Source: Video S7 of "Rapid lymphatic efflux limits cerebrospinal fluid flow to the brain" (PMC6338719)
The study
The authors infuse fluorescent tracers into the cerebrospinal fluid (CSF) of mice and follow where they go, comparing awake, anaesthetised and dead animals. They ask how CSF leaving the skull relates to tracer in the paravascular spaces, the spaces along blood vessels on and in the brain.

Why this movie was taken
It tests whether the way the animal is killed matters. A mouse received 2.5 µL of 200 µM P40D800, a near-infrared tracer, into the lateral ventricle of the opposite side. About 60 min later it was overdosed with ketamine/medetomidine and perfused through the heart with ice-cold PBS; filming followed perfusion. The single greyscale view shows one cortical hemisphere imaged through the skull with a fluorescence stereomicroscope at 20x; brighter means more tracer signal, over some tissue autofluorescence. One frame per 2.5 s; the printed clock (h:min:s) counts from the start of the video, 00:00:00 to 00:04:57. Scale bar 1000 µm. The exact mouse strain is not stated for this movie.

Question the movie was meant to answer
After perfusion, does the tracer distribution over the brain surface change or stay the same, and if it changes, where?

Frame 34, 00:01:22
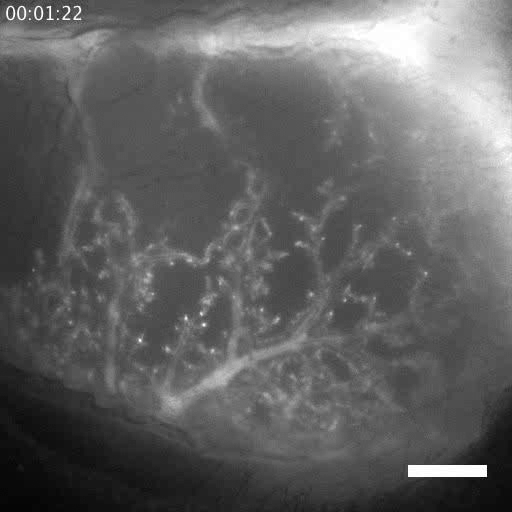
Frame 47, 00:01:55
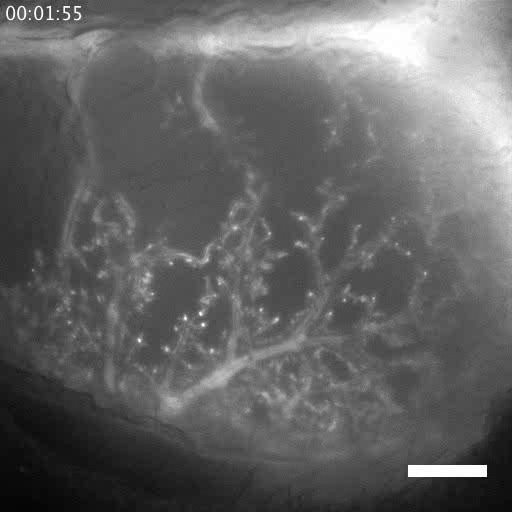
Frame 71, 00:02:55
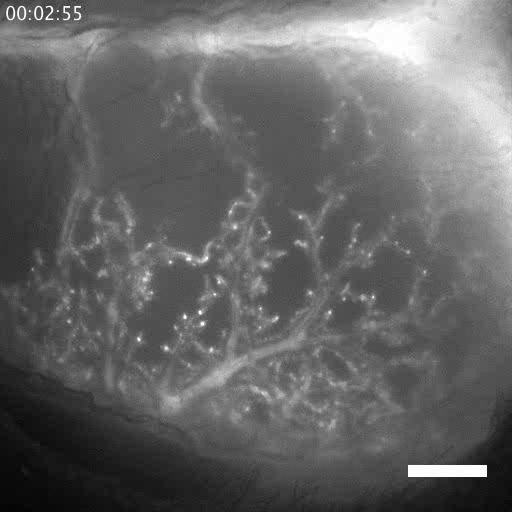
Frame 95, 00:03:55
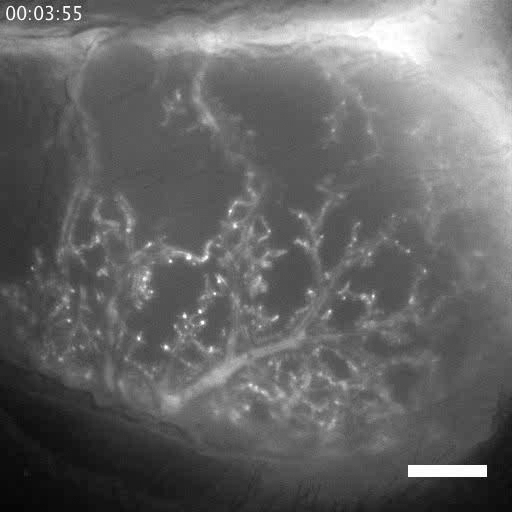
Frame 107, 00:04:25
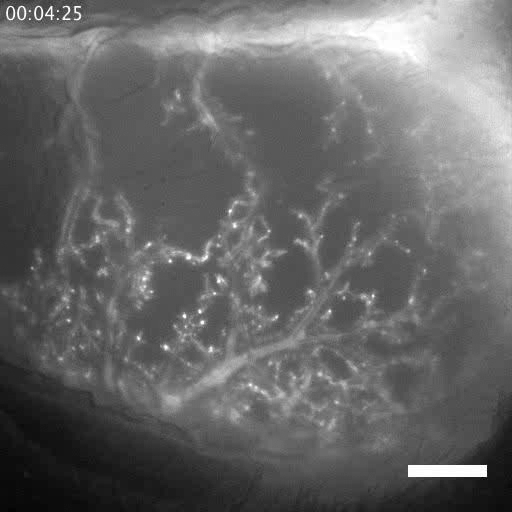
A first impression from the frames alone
Proximal ascending branches lose tracer and split into paired strands while distal branches gain. The frames show opposite changes in one arterial tree. The ascending branches look broad and solid at first, then dim and resolve into thin parallel strands. Smaller distal branches brighten, and the trunk stays level. Fresh supply from the trunk alone would not predict a loss in the segment between trunk and tips. One inference is that the solid look at the start marks a collapsed or constricted artery with a wide tracer-filled space. The lumen then partly reopens after perfusion, narrows that space and squeezes tracer distally. This would be a second phase, opposite in sign to the filling expected at death.

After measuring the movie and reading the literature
Fused vessel outlines partly separate after death
Minutes after death, some brain vessels outlined by tracer look again like two thin lines while smaller side branches brighten, but image sharpening explains part of this and the large branches do not selectively lose tracer.

When a mouse dies, tracer in the fluid around its brain arteries surges into smaller vessels. The source paper describes constriction of large branches after the last breath, then distal spread, also after perfusion. The first reader proposed a second phase in the perfused mouse: proximal branches lose tracer and split into strands because the artery reopens and squeezes tracer outward.

What cannot be tested comes first. There is no vessel-wall label, no fixed focus and no frame before perfusion, so artery diameter is unknown. The claim of selective loss came out negative. Raw signal changes by -1 to +4% in 5 of 5 central and left ascending segments. After local background correction they fall by 17-32%, but 3 of 3 trunk segments fall by 19-28%. Another correction makes some branches fall more than the trunk, so the size of loss depends on the model.

The distal gain is real: the linking branch rises 35% and an anterior tip 19%.

Splitting is seen in 4 of 10 non-trunk segments, belonging to just two vessels, one perhaps a vein. The central and left branches named by the first reader do not split convincingly.

Sharpness matters. In the overdose movie S4, a jump at frame 228 sharpens static specks and skull lines, and the strands separate more in 5 of 7 segments at once. S7 sharpens gradually: 68 of 74 measurable bright spots narrow. Yet the blur implied by those spots removes only about half of the S7 split. In S4, after the jump and with nearly steady sharpness, the dip still deepens in 6 of 7 segments, in all six by more than the jump gave. This goes against a pure focus artefact, and I lowered that explanation accordingly.

A small real late separation is therefore plausible in two mice killed in different ways. It is partial: late strand spacing remains below pre-death spacing in 6 of 6 reliable S4 segments, and raw branch signal falls in 0 of 7. That argues against full reopening and against visible squeezing-out. Partial reopening and uncovering of a dark lumen as overlying tracer moves away remain equally open.

A constriction phase followed by dilation that shrinks the surrounding space is known after spreading depolarisation (review), and perfusion fixation collapses these spaces. Neither the text read nor Figs 4, 5 and S5 report late separation. What is left as new is modest: a slow, partial re-separation minutes after death, seen in two movies, cause untested.

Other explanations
A. Partial reopening of a constricted artery that squeezes tracer distally (reopening about 25-30%; squeezing less). FOR: in S4 constriction is clear (spacing about 8-10 px before, dips vanish or shrink in 7 of 7 by frames 140-148), and dips later return in 6 of 7; spacing then grows by 0.5 px in 4 of the 5 segments with a usable dip at both times (the sampling step). AGAINST: late spacing stays below pre-death in 6 of 6 reliable segments (for example 5.5 against 8.0, 8.5 against 13.5); raw branch signal falls in 0 of 7 S4 segments and does not fall beyond 1% in S7; blur also shrinks spacing; S7 never shows the initial constriction.
B. Tracer lying over the vessel drains or moves into penetrating vessels and uncovers a dark lumen of fixed width (about 25-30%). FOR: corrected core falls in branches and trunk alike; small spacing change. AGAINST: raw signal does not fall; both upper-left strands brighten; correction depends on the model.
C. Sharpening only (about 25%): see above; fails quantitatively in both movies but the blur estimate is imperfect, since puncta may grow and lie at other depths.
D. Continued inflow alone (paper's view): explains distal gain, not the splitting.
E. Bleaching or display gain: unlikely, since distal and background rise while large branches stay level. Drift: split is visible unregistered.

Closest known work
PMC6338719 (opened, source): same movies; reports constriction then distal filling; lacks the late re-separation. PMC12175363 (review, opened, passages): after spreading depolarisation, constriction widens the perivascular space and later dilation shrinks it and may push tracer back; nearest to the proposed two-phase logic, but in living animals and, for stroke, 15-30 min later. PMC6242982 (opened, passages): perfusion with PBS then PFA gives retrograde flow and a ten-fold smaller space; differs by fixation and direction. PMC11163777 (review, opened, passages): compares stroke influx with post-mortem influx. PMC10390554 (abstract only): model. Left as new: only the slow partial re-separation within minutes after death, cause untested.

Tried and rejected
Unregistered difference image: shows loss, but drift-contaminated. Immediate flanks as background: apparent loss 30-50% in ascending and 28% in trunk; new bright vessels enter the flanks. Blur fits for central and 'ant b' segments were poor. My first reading, that the late S4 return is mostly a focus step, was rejected by a check. The trunk-mid dip and 'ant c' +91% are contaminated by neighbours. S4 segment 'left' never re-splits (0.1) and asc3 barely (1.7), which speaks against a uniform phase. No duplicated frames.

